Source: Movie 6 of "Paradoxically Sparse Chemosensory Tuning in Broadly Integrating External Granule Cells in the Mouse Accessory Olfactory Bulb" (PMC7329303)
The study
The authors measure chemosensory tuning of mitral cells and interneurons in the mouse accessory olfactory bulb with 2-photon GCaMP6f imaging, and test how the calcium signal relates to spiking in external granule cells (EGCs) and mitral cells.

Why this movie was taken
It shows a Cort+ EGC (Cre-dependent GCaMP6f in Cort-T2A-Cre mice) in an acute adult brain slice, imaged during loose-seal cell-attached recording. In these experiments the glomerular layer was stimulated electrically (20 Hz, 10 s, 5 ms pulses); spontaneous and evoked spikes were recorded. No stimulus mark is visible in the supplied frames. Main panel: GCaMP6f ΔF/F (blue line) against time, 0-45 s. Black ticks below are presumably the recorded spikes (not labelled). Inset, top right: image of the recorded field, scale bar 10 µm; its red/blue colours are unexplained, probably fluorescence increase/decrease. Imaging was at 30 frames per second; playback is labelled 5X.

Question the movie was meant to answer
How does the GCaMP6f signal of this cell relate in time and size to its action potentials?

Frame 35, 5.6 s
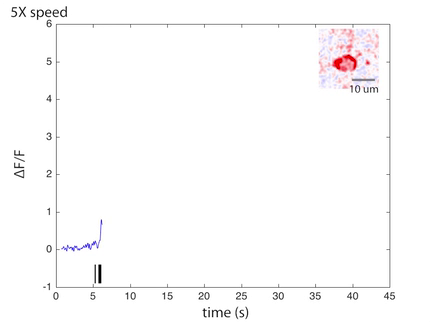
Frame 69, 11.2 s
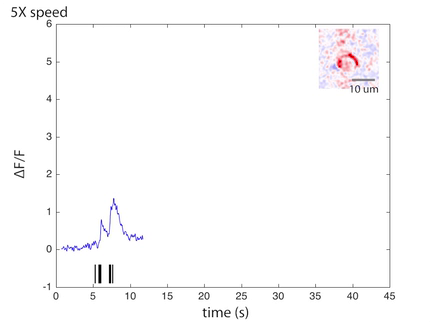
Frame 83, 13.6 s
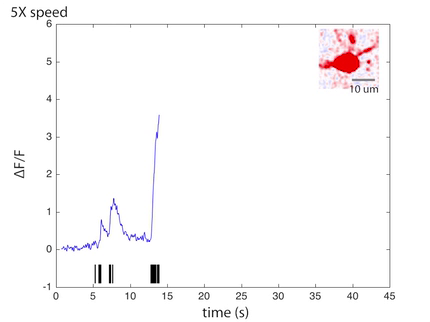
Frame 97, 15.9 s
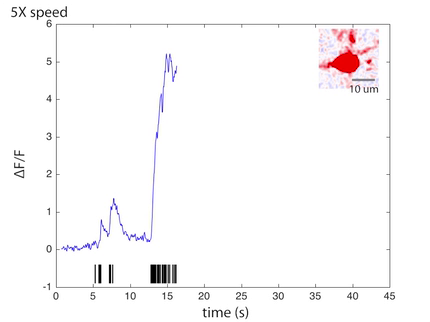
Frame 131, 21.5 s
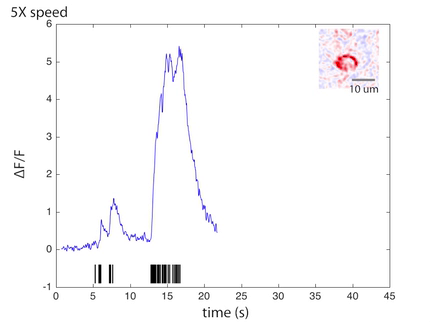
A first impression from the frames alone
Soma centre fills late: pale while calcium rises, filled at a similar mean ΔF/F while it falls, as a lagging nuclear calcium signal would give. Seen: near the second-burst peak (7.6 s frame, ΔF/F about 1.2-1.35) and early in the train (12.7 s frame, about 1.6) the soma is a rim with a paler centre. During decay (19.2 s frame, about 1.5) the centre is filled, and the rim returns by 20.5 s (about 0.9). My notes put the filled centre down to display saturation or out-of-focus light. Either could fill it at the highest signals, but at matched mean ΔF/F neither alone readily explains the different patterns on rise and fall. Known: nuclear calcium generally rises and falls more slowly than cytosolic calcium, and indicators without a nuclear-export guarantee can leak into nuclei. Inference: a long train, but not a short burst, may load the nucleus and outlast the spikes, which matters for activity-dependent transcription and would slow whole-soma decay. Main caveats: smoothing of the inset or trace during the fast rise, and slight focus shift.

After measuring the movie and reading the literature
No seconds-long nuclear calcium lag in this neuron
The middle of this neuron looks filled for longer while its calcium falls, but this mostly reflects a clipped colour scale and one fast-rising movie frame: its brightness follows the whole-cell signal to within about half a second, and a shorter lag can be neither shown nor excluded.

Does calcium in the nucleus of this external granule cell lag behind its cytoplasm, filling late in a spike train and staying high after it? The decisive test, separate unsaturated nuclear and cytoplasmic traces at 30 Hz, cannot be run on this movie. What can be tested rules out a lag of about a second or more, in one cell and one train; a lag of about 0.4 s or less stays open.

The pictures are as described: a rim with a pale centre near the burst-2 peak and early in the train, solid red early in the decay, a rim again about 4 s after the last spike. But the colour scale clips, so a filled centre only means a threshold was passed.

The key match does not hold. In frame 78 the trace sweeps from 0.57 to 1.61, and the reader used its end. One image later, at 2.1, the centre is near the ceiling (223), as at 2.0 on the way down (226). Against my reading, two decay frames stay 20-30 units above frame 78 at similar trace values. The rise crosses this range in about one 0.2 s image, the fall takes about a second, so the filled stage is seen mostly on the fall.

Modelled as a clipped, low-passed copy of the trace, the centre fits best with a lag of 0-0.4 s, depending on an unknown display delay; the best single fit has 0.3 s, and 1 s fits badly throughout. The method recovers injected lags.

The other movies give no seconds-long lag in 3 of 3; injected lags of 0.4 s were recovered there too. The small loops disagree: none in movie 5, the other EGC; one in the nuclear-lag direction in movie 4; one in the opposite direction in movie 7.

The measurement can see a loop. Dendrites read 83-132 on the rise at trace 1.2-2.1 but about 20 on the fall at 1.7-2.0, in 4 of 4 neurite patches. Movie 4 repeats it, movie 5's single dot does not. The cause is untested; dendrites ahead of soma are already described, with a central-to-nuclear delay of about 0.2 s.

The source paper treats each cell as one ΔF/F value, and Fig. 6 has no subcellular plot. That the centre is nucleus, and dim because GCaMP is partly excluded, is inference. The ideas about transcription and slow whole-soma decay are untested and have no support here.

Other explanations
1. Nuclear lag of about 1 s or more, or loading that long outlasts the spikes: under 5%. 0 of 4 cells; tau of 1 s fits badly at every delay tried.
2. Short nuclear lag of about 0.4 s or less: about 40% that one exists; it can coexist with the main explanation. For: best overall fit tau 0.3 s, residual excess on the fall, the movie 4 loop. Against: no loop in movie 5, opposite loop in movie 7, trade-off with the unknown display delay. Independent cytoplasmic and nuclear traces at 30 Hz are needed and not available.
3. Focus or lateral shift: contributes in places (about 50%). A displaced crescent with a blue edge in frames 49-60 shows 2-3 px of movement after burst 2. Registered shift is 0 in frames 112-134. Axial shift is untested.
4. Dendrites clearing before soma: shown in this cell; may have helped the impression. Cause (surface-to-volume) is inferred.
5. A long train but not a short burst loads the nucleus: not supported. The burst does not reach the trace level at which the centre clips; burst fits are poorer (RMS 19 or more), with movement, so bursts do not decide it.

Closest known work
Nearest: PMC9795003 (opened). Cultured hippocampal neurons, Fura-2, 30 Hz: calcium rises first in dendrites, then under the membrane, centrally, and last in the nucleus, with a central-to-nuclear delay of about 0.2 s. Same: dendrites ahead of soma; a nuclear delay of that size lies within our limit. Differs: cell type, dye, rise phase. Left as new: only the cell type, and the nuclear step is not demonstrated here.
PMC1950097 (opened): hippocampal neurons, calcium uncaging; no measurable delay across the nuclear envelope. Differs: uncaging, not spikes.
PMC10060165 (opened): states that nuclear calcium signals are slower and that GCaMPs without an export signal are fairly excluded from the nucleus. This is the general claim the reader relied on.
PMC2262942 (opened): no passage returned for 'nucle'.
No paper on AOB granule cell nuclear calcium appeared in the searches.

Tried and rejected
Soma registration slipped by 2 px on saturated frames 80-81, so fixed ROIs were used for the train. A darkest-patch measure was noisier. Half-fall times (dendrite 17.7, centre 20.9, rim 22.3 s) are not kinetics, because clipping delays them. Trace reading failed for movies 4 and 5 and the matched frames in a check were wrong; ROI-against-ROI plots replaced them. A fit over bursts and train together with free delay preferred tau 0.5 s (RMS 13.8 against 15.0 with none); with delays fixed it gives 0-0.4 s. The bootstrap in a check holds only at a 0.1 s delay and is not relied on. About one frame in six is a repeat (226 unique images) and was dropped from the fits.

